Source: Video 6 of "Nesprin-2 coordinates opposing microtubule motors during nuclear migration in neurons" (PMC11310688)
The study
The authors examine how the nuclear envelope protein Nesprin-2 relates to the microtubule motors dynein and kinesin-1, using mouse cerebellar granule neurons and cargo-transport assays in cell lines.

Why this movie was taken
It is a drug-inducible cargo assay in living MRC5 cells, chosen because they are flat with sparse microtubules. Rapalog links peroxisomes to an FRB-fused protein: truncated kinesin-1 Kif5B, the N-terminal part of the dynein-associated protein BicD2, or a Nesprin-2 fragment (SR48ΔKASH). Green is the peroxisome marker PEX-GFP-FKBP; magenta is microtubules, apparently mCherry-α-tubulin. Top panel: merge; bottom panel: green alone. The file probably joins clips of the different constructs; their order and boundaries are not labelled in the frames seen, and the clock may restart. In the matching figure, microtubule minus ends are left and plus ends right; this is not confirmed for the movie. Single confocal plane, about 0.1 s apart, filmed within 30 min after rapalog; played at 60 frames per second. Printed clock: 0.0 s in the first frame, 23.2 s in the last. Scale bar 2 µm.

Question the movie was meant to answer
How do single peroxisomes behave relative to microtubules when linked to each protein, and does this differ between proteins?

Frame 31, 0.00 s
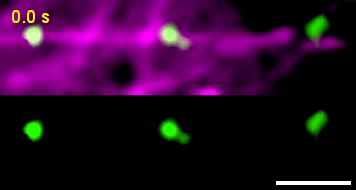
Peroxisomes in this flat MRC5 cell are being used as cargo for kinesin-1: a card reading "Kif5B" precedes this recording, so rapalog should here bridge FKBP on the peroxisome membrane to FRB-fused truncated Kif5B. Peroxisomes in mammalian cells normally spend most of their time jiggling in the cytoplasm, with only occasional runs along microtubules, so an added motor should stand out. Truncated Kif5B should walk toward microtubule plus ends. It is the reference for BicD2's N-terminal part, which recruits dynein and dynactin for minus-end transport, and for the Nesprin-2 fragment, which carries no motor and can move only through motors it recruits.

Rapalog is already present, but one frame cannot show transport. Three PEX-GFP-positive peroxisomes, each about half a micrometre across, are in view. Two overlie a long microtubule track, probably a bundle; the middle one has a smaller lobe, either a constricted or dividing peroxisome or a close neighbour. The third sits by a tubulin-containing tip at what looks like the cell margin. Microtubules tapering into that margin would fit plus ends pointing outward, as is usual in such cells, but polarity is not shown here. Overlap in one plane suggests proximity to the track, not proven attachment.

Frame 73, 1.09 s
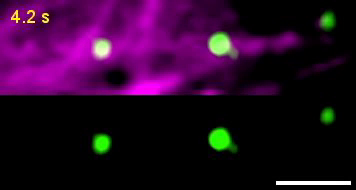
Kif5B is now probably hauling the peroxisomes outward. Both inner peroxisomes travel toward the cell margin, the innermost by about 1.8 µm and the middle one by about 1.3 µm in 4.2 s (roughly 0.4 and 0.3 µm/s). Neither makes a clear reversal; each slows around 2–3 s and then speeds up. The tubulin-poor gap beside them barely shifts, and slightly the other way, arguing against whole-cell drift. Because the attached motor is plus-end directed, sustained outward travel suggests that plus ends face the margin, as expected.

At the margin, the third peroxisome stretches by 0.6 s and resolves into two bodies by 2.2 s. The outer one then leaves the field while the inner one lingers. Unequal pulling may have separated a dividing peroxisome, but two overlapping ones could simply have parted. The middle peroxisome's lobe fades and reappears on its leading side, perhaps as a motor-pulled extension or a small neighbour crossing the focal plane.

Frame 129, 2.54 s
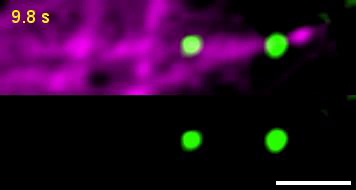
Peroxisomes keep moving outward, probably pulled by Kif5B, but each on its own schedule. The innermost travels about 2.4 µm in 5.6 s (about 0.4 µm/s) without a clear reversal. The middle one nearly stalls until 7.0 s, shifting sideways by about a third of a micrometre, then runs about 1.3 µm along the bundle at nearly 0.5 µm/s. That pause could be motors switching microtubules, or the bundle bending under load. The tubulin-poor gap shifts slightly inward, so cell drift cannot explain the outward runs.

The middle peroxisome's faint lobe separates by 5.0 s and moves ahead as a small body, at a similar average speed to the innermost. This weakens the motor-pulled extension reading unless it pinched off; a small neighbour remains possible. The peroxisome that lingered at the margin holds until 7.8 s, then heads out of the field.

Sustained one-way travel is what a plus-end motor should produce if plus ends face outward. Because all cargo carries the same motor, the differing pauses probably reflect local track or attachment conditions.

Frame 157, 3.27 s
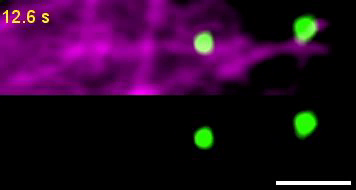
Motors are probably still driving the outer peroxisome toward the cell tip, now along one branch of a fork. It travels about 0.9 µm in 2.8 s without a clear reversal, speeding up from roughly 0.25 to 0.4 µm/s after 11.2 s. The tubulin beyond it resolves into two prongs by 11.8 s, and the peroxisome swings sideways onto one while the other stays behind. Motors probably engaged that microtubule, though the filament splaying could have carried the cargo sideways. By 12.6 s the peroxisome tapers toward the junction, perhaps because membrane is still tethered to the other branch.

The inner peroxisome, by contrast, creeps only about 0.15 µm until 12.2 s, then steps outward by a similar distance in 0.4 s. Two cargoes pausing at different times suggests local attachment or obstruction rather than whole-cell movement. The microtubules near the margin also rearrange, so small sideways shifts should not be credited to motors alone.

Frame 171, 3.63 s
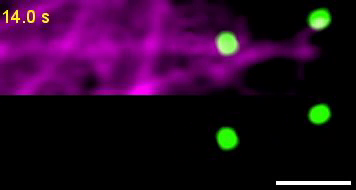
Motors are probably pulling both peroxisomes outward again. The inner one has left its pause and runs steadily for about 0.6 µm in 1.4 s (roughly 0.45 µm/s). Pausing and then restarting in the same direction fits motors detaching and re-engaging, or an obstacle being cleared, better than opposing motors taking turns.

The outer peroxisome covers about 0.45 µm along its branch (roughly 0.3 µm/s) and loses its taper by about 13.4 s. The trailing membrane probably recoiled once a local attachment let go, which fits the earlier tether idea, though a small shift in focus could look similar. By 14.0 s tubulin no longer shows ahead of it, so this cargo may be near its microtubule's end; it has not visibly detached.

The other prong blunts and recedes by about 0.25 µm. Microtubule shortening could do this, but so could bending out of the focal plane. Because the prong recedes while both cargoes advance, a common drift cannot explain their movement.

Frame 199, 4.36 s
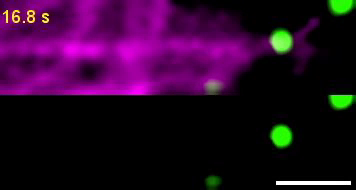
Motors probably keep driving cargo outward. The inner peroxisome makes the steadiest run so far, about 1.4 µm in 2.8 s (0.5 µm/s) without a visible pause, and passes from the broad microtubule array into the narrow neck before the fork. A third, fainter peroxisome, probably smaller or partly out of focus, enters from the side at about 15.0 s and also moves outward. The tubulin-poor gap shows no matching outward shift.

The outer peroxisome advances another 0.7 µm at about half that speed. The tubulin tip behind it stays in place, so by 16.8 s a gap of roughly 0.4 µm separates them. This weakens the idea that the cargo was near its microtubule's end: a dim or out-of-focus microtubule may carry it further, though release and passive movement remain possible.

Meanwhile the tubulin-filled margin beside the neck recedes and thin side projections emerge or fade at the fork. Local cell-edge retraction could explain this, so the earlier prong loss need not mean microtubule shortening.

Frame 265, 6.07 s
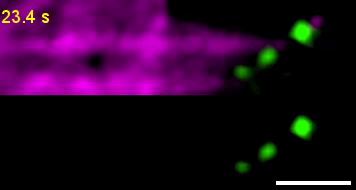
Kif5B probably still carries cargo outward, but traffic slows and bunches at the narrowing tip. The outermost peroxisome completes its run and leaves the field by about 17.6 s. The inner one, the fast runner of the last interval, nearly stalls at the fork, gaining about 0.15 µm from 17.8 to 21.2 s, then creeps outward another 0.3 µm by 23.4 s. Tubulin thins around it and the lower prong fades, so its motors may be short of track, though a dim or out-of-focus microtubule could remain.

The fainter peroxisome is followed by a second small one, both heading obliquely toward the neck at about 0.3–0.4 µm/s. The leader slows, the follower closes on it and they overlap by 22.2 s. One then moves ahead, leaving them about 0.8 µm apart. Queuing on a shared track explains this better than fusion, and their relative brightness suggests the order was kept.

The tubulin-poor gap shifts about 0.3 µm sideways but hardly outward, so cell movement may explain some lateral displacement. The outward runs, still without clear reversals, keep fitting a plus-end motor with plus ends toward the margin.

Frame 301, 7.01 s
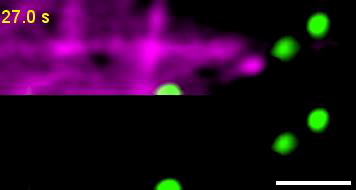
Motors probably keep feeding cargo outward, so peroxisomes bunch again in the narrow tip. The leading bright peroxisome creeps only about 0.5 µm in 3.6 s (0.13 µm/s). Behind it, the small follower hardly moves until 24.0 s, then runs at about 0.5 µm/s from 24.6 to 25.8 s and catches its slowing neighbour. By 27.0 s the two are one brighter, tapered body. Overlap on a shared track is likelier than fusion, since they parted after their last meeting. The neighbour's brief dimming at 24.6 s was probably a focal excursion.

A large peroxisome enters from the side at 25.4 s and also heads outward, at roughly 0.5 µm/s, far faster than the slight shift of the tubulin-poor gap.

Meanwhile a bright tubulin-rich end advances about 1.4 µm between 25.2 and 27.0 s. At nearly 0.8 µm/s, this exceeds typical microtubule growth in cells, so sliding or bending into focus is likelier. The tracks themselves therefore move, perhaps carrying some cargo with them.

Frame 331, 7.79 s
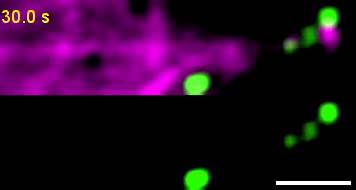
Motors probably keep pulling, and the bunched peroxisomes come apart again. The merged body elongates by 28.0 s, trails a tail at 29.4 s and is two small bodies about 0.6 µm apart by 30.0 s. Its front part gains about 0.4 µm in the last second while the rear stays nearly in place. This second separation supports overlap over fusion, though stretching and division of one body would look similar. The leading bright peroxisome only creeps, at about 0.1 µm/s.

The large peroxisome runs outward about 0.9 µm by 29.4 s (nearly 0.4 µm/s) while the tubulin-poor gap shifts slightly inward. It then slips back about 0.1 µm, too little to imply dynein.

The bright tubulin-rich end fades at the array's edge by 28.6 s as tubulin signal appears at the merged body and beyond it, brightening beside the leader. If this is one structure, it outpaces microtubule growth; a sliding microtubule or a cytoplasmic bulge in a thin process is likelier.

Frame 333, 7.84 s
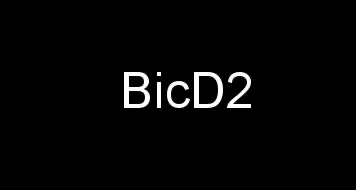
The Kif5B part of the comparison has ended, and the experiment now turns to dynein. A card reading "BicD2" replaces the cell, so nothing biological can be followed here. A Kif5B card opened the previous recording in the same way, so the mostly one-way outward runs at about 0.3–0.5 µm/s belong to cargo carrying kinesin-1, and what follows should be BicD2.

In other work, the N-terminal part of BicD2, free of the autoinhibition seen in the full-length protein, links dynein to dynactin and activates processive minus-end transport. Peroxisomes should therefore now run mainly inward, toward the microtubule-organising centre. Such a reversal would fit plus ends facing the margin in the Kif5B cell, but a different cell will need its own polarity judged.

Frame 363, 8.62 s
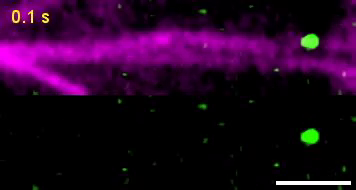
A new recording begins, probably of a cell whose peroxisomes carry the BicD2 fragment, as the preceding card suggests. Its restarted clock and different microtubule layout make this a separate cell or region, so the polarity assumed earlier cannot simply be carried over. Dynein would be expected to act here, but a single time point shows no transport.

One compact PEX-GFP-positive peroxisome, about 0.5 µm across, lies where the microtubule bundle thins out. It sits in line with the bundle's fading upper strand and about half a micrometre from the clearer lower one, so it may be on a dim microtubule or not attached at all. The tubulin is brightest at the opposite end, where a second bundle joins. If microtubules converge there toward their organising centre, dynein should pull the peroxisome that way along several micrometres of track. That polarity is a guess. The scattered tiny specks are probably detector noise rather than cargo.

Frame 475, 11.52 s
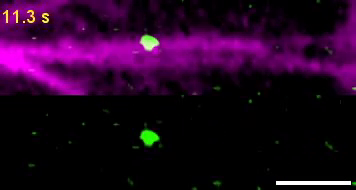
Dynein is probably what drives this peroxisome: it runs toward the bright end where the bundles converge, then halts partway. It covers about 1.5 µm by 1.9 s (nearly 0.9 µm/s), another 1.9 µm by 3.9 s at similar speed, and 0.8 µm more by 5.7 s as it slows, with no visible reversal. The bundle stays put, so drift cannot explain the run. This is roughly twice the usual speed in the Kif5B clip. Direction fits dynein if minus ends lie at the convergence, as the matching figure's layout would suggest; polarity remains unproven.

The peroxisome tapers at its front at 1.9 s and looks elongated at 3.9 s, but its outline fluctuates just as much after it has stopped, so its shape does not report motor pulling.

From about 5.5 s it moves less than 0.15 µm, sitting at the bundle's edge about 3 µm short of the convergence. Track apparently remains ahead, so an obstacle, a microtubule crossing or inactive motors are likelier than a track end. Its steadiness suggests it is still held rather than drifting free.

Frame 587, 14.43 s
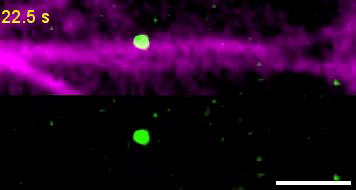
The BicD2-linked peroxisome stays held at the bundle's edge, and dynein, if engaged, achieves only one short step. It keeps its place to within about 0.05 µm from 11.3 to 16.9 s, then shifts about 0.2 µm toward the convergence, mostly between 18.7 and 20.7 s, and is still there at 22.5 s. The bundle does not shift with it. The step continues the earlier run's direction, so it fits a brief dynein pull against a restraint, though one small displacement could also be a slip of the tether.

A free peroxisome would probably wander further over more than ten seconds, which supports the idea that it is held. Motors stalled on the microtubule could do this; so could contact with the ER, which tethers peroxisomes through ACBD5 and VAPB in other work. Nothing here distinguishes them. The peroxisome changes outline several times, briefly tapering or looking smaller, but not in step with movement, so tugging and focus cannot be separated. No sustained reversal appears, giving no sign of a competing kinesin.

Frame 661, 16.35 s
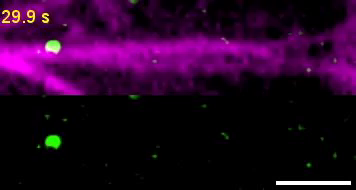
Dynein has probably taken hold again: after nearly 20 s of being held, the BicD2-linked peroxisome breaks into a second fast run toward the convergence. It stays put until 25.1 s, covers about 1.2 µm by 26.3 s and another 1.1 µm by 27.5 s (0.9–1 µm/s), then stops within roughly a micrometre of where the bundles join. The bundle does not move with it. The restart matches the first run in direction and speed, so the long hold was reversible and the track beyond it usable. A tether letting go, a crossing microtubule being cleared or inactive dynein re-engaging could each explain this.

The peroxisome looks tapered at 26.3 s, but similar outlines appeared while it was held, so this need not mean pulling from the front. From 27.7 s it barely moves through 29.9 s. Two fast runs separated by a long halt, with no sustained reversal, fit minus-end transport, though polarity remains unproven.

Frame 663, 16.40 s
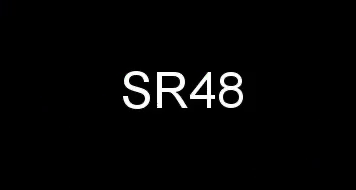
The dynein part of the comparison has ended, and the experiment now turns to Nesprin-2. A card reading "SR48" replaces the cell, so no transport can be followed here. Cards have introduced both earlier clips, so the outward peroxisome runs at about 0.3–0.5 µm/s were probably kinesin-1's, and the roughly 0.9 µm/s runs with a long halt BicD2–dynein's.

The Nesprin-2 fragment has no motor domain, so its peroxisomes must borrow motors from the cell. In other work, Nesprin-2 binds kinesin-1 light chain 2 through a LEWD motif and dynein through BicD2, at neighbouring sites that do not overlap, so either or both motors could act [PMC13001094]. Steady one-way runs would suggest that one motor dominates; reversals on a single track would suggest that both motors act on the same cargo. Polarity will again need judging in the new cell.

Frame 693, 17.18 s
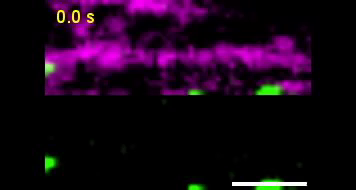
Peroxisomes in a new recording probably now carry the Nesprin-2 fragment, as the SR48 card suggests, so any motor-driven runs should depend on kinesin-1 or dynein borrowed from the cell. The clock has restarted and the microtubule layout is new, so this is a separate cell or region. One time point shows no transport yet.

Three PEX-GFP-positive peroxisomes are in view, all cut by the field edge. One overlaps the flank of a long microtubule bundle, near its brighter end, and has about 7 µm of track ahead of it, which makes it the best candidate for a readable run. The other two lie about 0.9 µm off the bundle, and the larger abuts a short tubulin segment that may be a second track. Tubulin is denser toward the first peroxisome's end. If minus ends lie there, as in the matching figure, a run along the bundle into the field would implicate kinesin-1, while dynein would hold or withdraw the cargo. That polarity is a guess.

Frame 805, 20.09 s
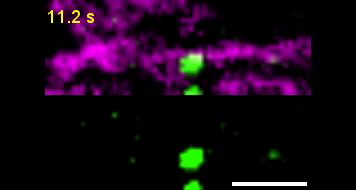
The Nesprin-2-linked cargo probably recruits kinesin-1, and then turns straight back. A peroxisome comes into focus on the bundle at 1.8 s and runs about 2.2 µm away from the denser end between 2.0 and 4.4 s (0.9 µm/s). This is about twice the usual speed in the Kif5B clip, but close to the roughly 0.8 µm/s of unloaded kinesin-1 in other work [PMC9817212]. Calling it kinesin-1 requires minus ends at the dense end, so dynein on an oppositely oriented microtubule remains possible. The runner is probably not the peroxisome first seen at the field edge, which fades in place while faint signal already flickers near where the runner surfaces.

At 4.2–4.6 s the runner abuts a small, dim PEX-GFP body on the bundle, and reverses without a clear stall. It retreats about 0.5 µm by 5.2 s (0.6 µm/s), then more slowly, ending about 1 µm back by 11.2 s and slightly off the bundle. The peroxisome beside it stays put, which argues against drift. Dynein could cause this retreat, but so could motor slippage, recoil or a collision. The small body instead creeps outward by about 0.8 µm between 5.2 and 11.2 s.

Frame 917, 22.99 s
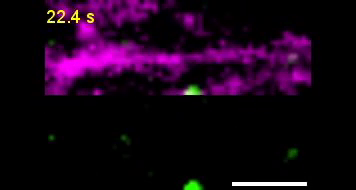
The Nesprin-2-linked cargo now makes a long return, which suggests the fragment can engage dynein as well as kinesin-1. The peroxisome creeps back only about 0.1 µm by 14.8 s. It then travels along the same bundle toward the denser end, covering about 2.2 µm between 15.6 and 20.0 s (averaging 0.5 µm/s). The first stretch, to 16.8 s, is close to the BicD2 cargo's speed; a brief outward jog of about 0.2 µm at 17.0–17.4 s interrupts the run. The neighbouring peroxisome and bundle hold position, ruling out drift. This strengthens the dynein reading of the earlier retreat, since tether recoil would not explain such a long return.

At 20.0 s the cargo turns again, moves outward about 0.4 µm by 21.2 s and stays there while it dims. By 22.4 s only a faint trace remains. It was about 2 µm inside the field edge, so it probably sank out of focus rather than leaving.

A tail points backward at 16.8 s, as if the membrane is held behind while motors pull ahead. Repeated turns on one bundle fit two opposing motors on the same cargo, though switching between oppositely oriented microtubules with one motor type remains possible.

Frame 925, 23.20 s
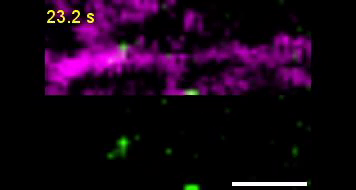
Nesprin-2-linked cargo makes no new run in this last 0.8 s, but the peroxisome lost from view has probably not left. A dim, irregular PEX-GFP signal reappears on the bundle near its denser end at 23.0–23.2 s, after only a faint trace there at 22.4 s and none at 22.8 s. It lies within about 0.1 µm of where the returning peroxisome dimmed, so this is probably the same cargo dipping out of focus and coming back, though a different, small one could be surfacing.

Across the clips, Kif5B cargo mostly moved one way and BicD2 cargo ran one way with a long halt, whereas Nesprin-2 cargo ran out, turned back and returned, with short outward movements during and after the return. That fits a fragment recruiting both kinesin-1 and dynein. Polarity is unproven, switching between opposed microtubules remains possible, and the large reversal rests on one peroxisome.

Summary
Rapalog ties peroxisomes to a chosen motor or adaptor, so their travel along microtubules reports which motors it engages. A card names the construct before each clip. Times are each clip's own clock.

In the Kif5B clip (0–30.0 s), several peroxisomes move toward the cell margin at about 0.3–0.5 µm/s. They pause independently, and those still in view bunch in the narrow tip after about 17 s, but show no sustained reversal.

In the BicD2 clip, one peroxisome runs about 4 µm toward converging bundles by 5.5 s, at up to 0.9 µm/s. It is held from about 5.5 to 25.1 s, apart from a 0.2 µm step, then runs another 2.3 µm by 27.5 s in the same direction.

In the SR48 (Nesprin-2) clip, a peroxisome surfaces on the bundle and runs about 2.2 µm away from its denser end between 2.0 and 4.4 s. It turns back at once, retreating about 1 µm, mostly by 9 s. It then returns another 2.2 µm between 15.6 and 20.0 s, with a brief outward jog, turns outward again for about 0.4 µm and dims. A dim signal at the same place at 23.2 s is probably the same peroxisome. A small second body creeps slowly outward.

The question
The movie answers this partly. Kif5B cargo moves one way, toward the margin (0.0–16.8 s). BicD2 cargo also moves one way, toward the convergence, in two fast runs around a long hold (0–5.5 s and 25.1–27.5 s). Nesprin-2 cargo goes out and comes back along one bundle (2.0–4.4, 4.4–9 and 15.6–20.0 s). The proteins therefore appear to differ, and the Nesprin-2 behaviour fits recruitment of both kinesin-1 and dynein, whose binding routes do not overlap in other work [PMC13001094].

The study's COS7 movies, one cell each, agree: over an hour Kif5B spreads peroxisomes to the edge, BicD2 packs them centrally and SR48 does some of each. An SR48 version named LEAA, probably altered in the kinesin-binding LEWD motif, keeps them central, whereas the AAVV version, probably impaired in dynein binding, lets them spread by 60 min.

Polarity is not shown, and a bundle may hold opposed microtubules. One BicD2 runner and one reversing Nesprin-2 cargo cannot establish how often each behaviour occurs.

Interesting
1. Nesprin-2 cargo runs out at about 0.9 µm/s, about twice the usual Kif5B speed, but returns at about 0.5 µm/s on average, roughly half the BicD2 speed, although its first stretch is faster. Native kinesin-1 may outperform crowded truncated motors, while kinesin may resist dynein on the return. The mid-return jog and the last turn fit such opposition. Confidence is low, with single runs from different cells. Measure many runs across expression levels, with kinesin light chain or dynein depleted.

2. BicD2 cargo is held for nearly 20 s, then resumes the same way. The restraint is therefore reversible, perhaps ER contact, a microtubule crossing or inactive dynein. The hold is clear; its cause is unknown. In fibroblasts, silencing ACBD5 increases peroxisome movement [PMC5294785]. Image ER and dynein together, and deplete ACBD5 or VAPB to see whether holds shorten.

3. In the Kif5B clip, a tubulin-rich end advances at nearly 0.8 µm/s (25.2–27.0 s), faster than typical microtubule growth. Microtubules may slide, possibly through the expressed motor, or bend into focus. Confidence is low to moderate. Photomark tubulin, track EB1, and compare cells with and without the Kif5B construct.

4. Nesprin-2 cargo reverses just as it abuts a small peroxisome-marker body on the bundle (4.2–4.6 s). A collision may have stopped kinesin and let dynein take over, but one event could be coincidence. Compare how often reversals occur at and away from other cargo.

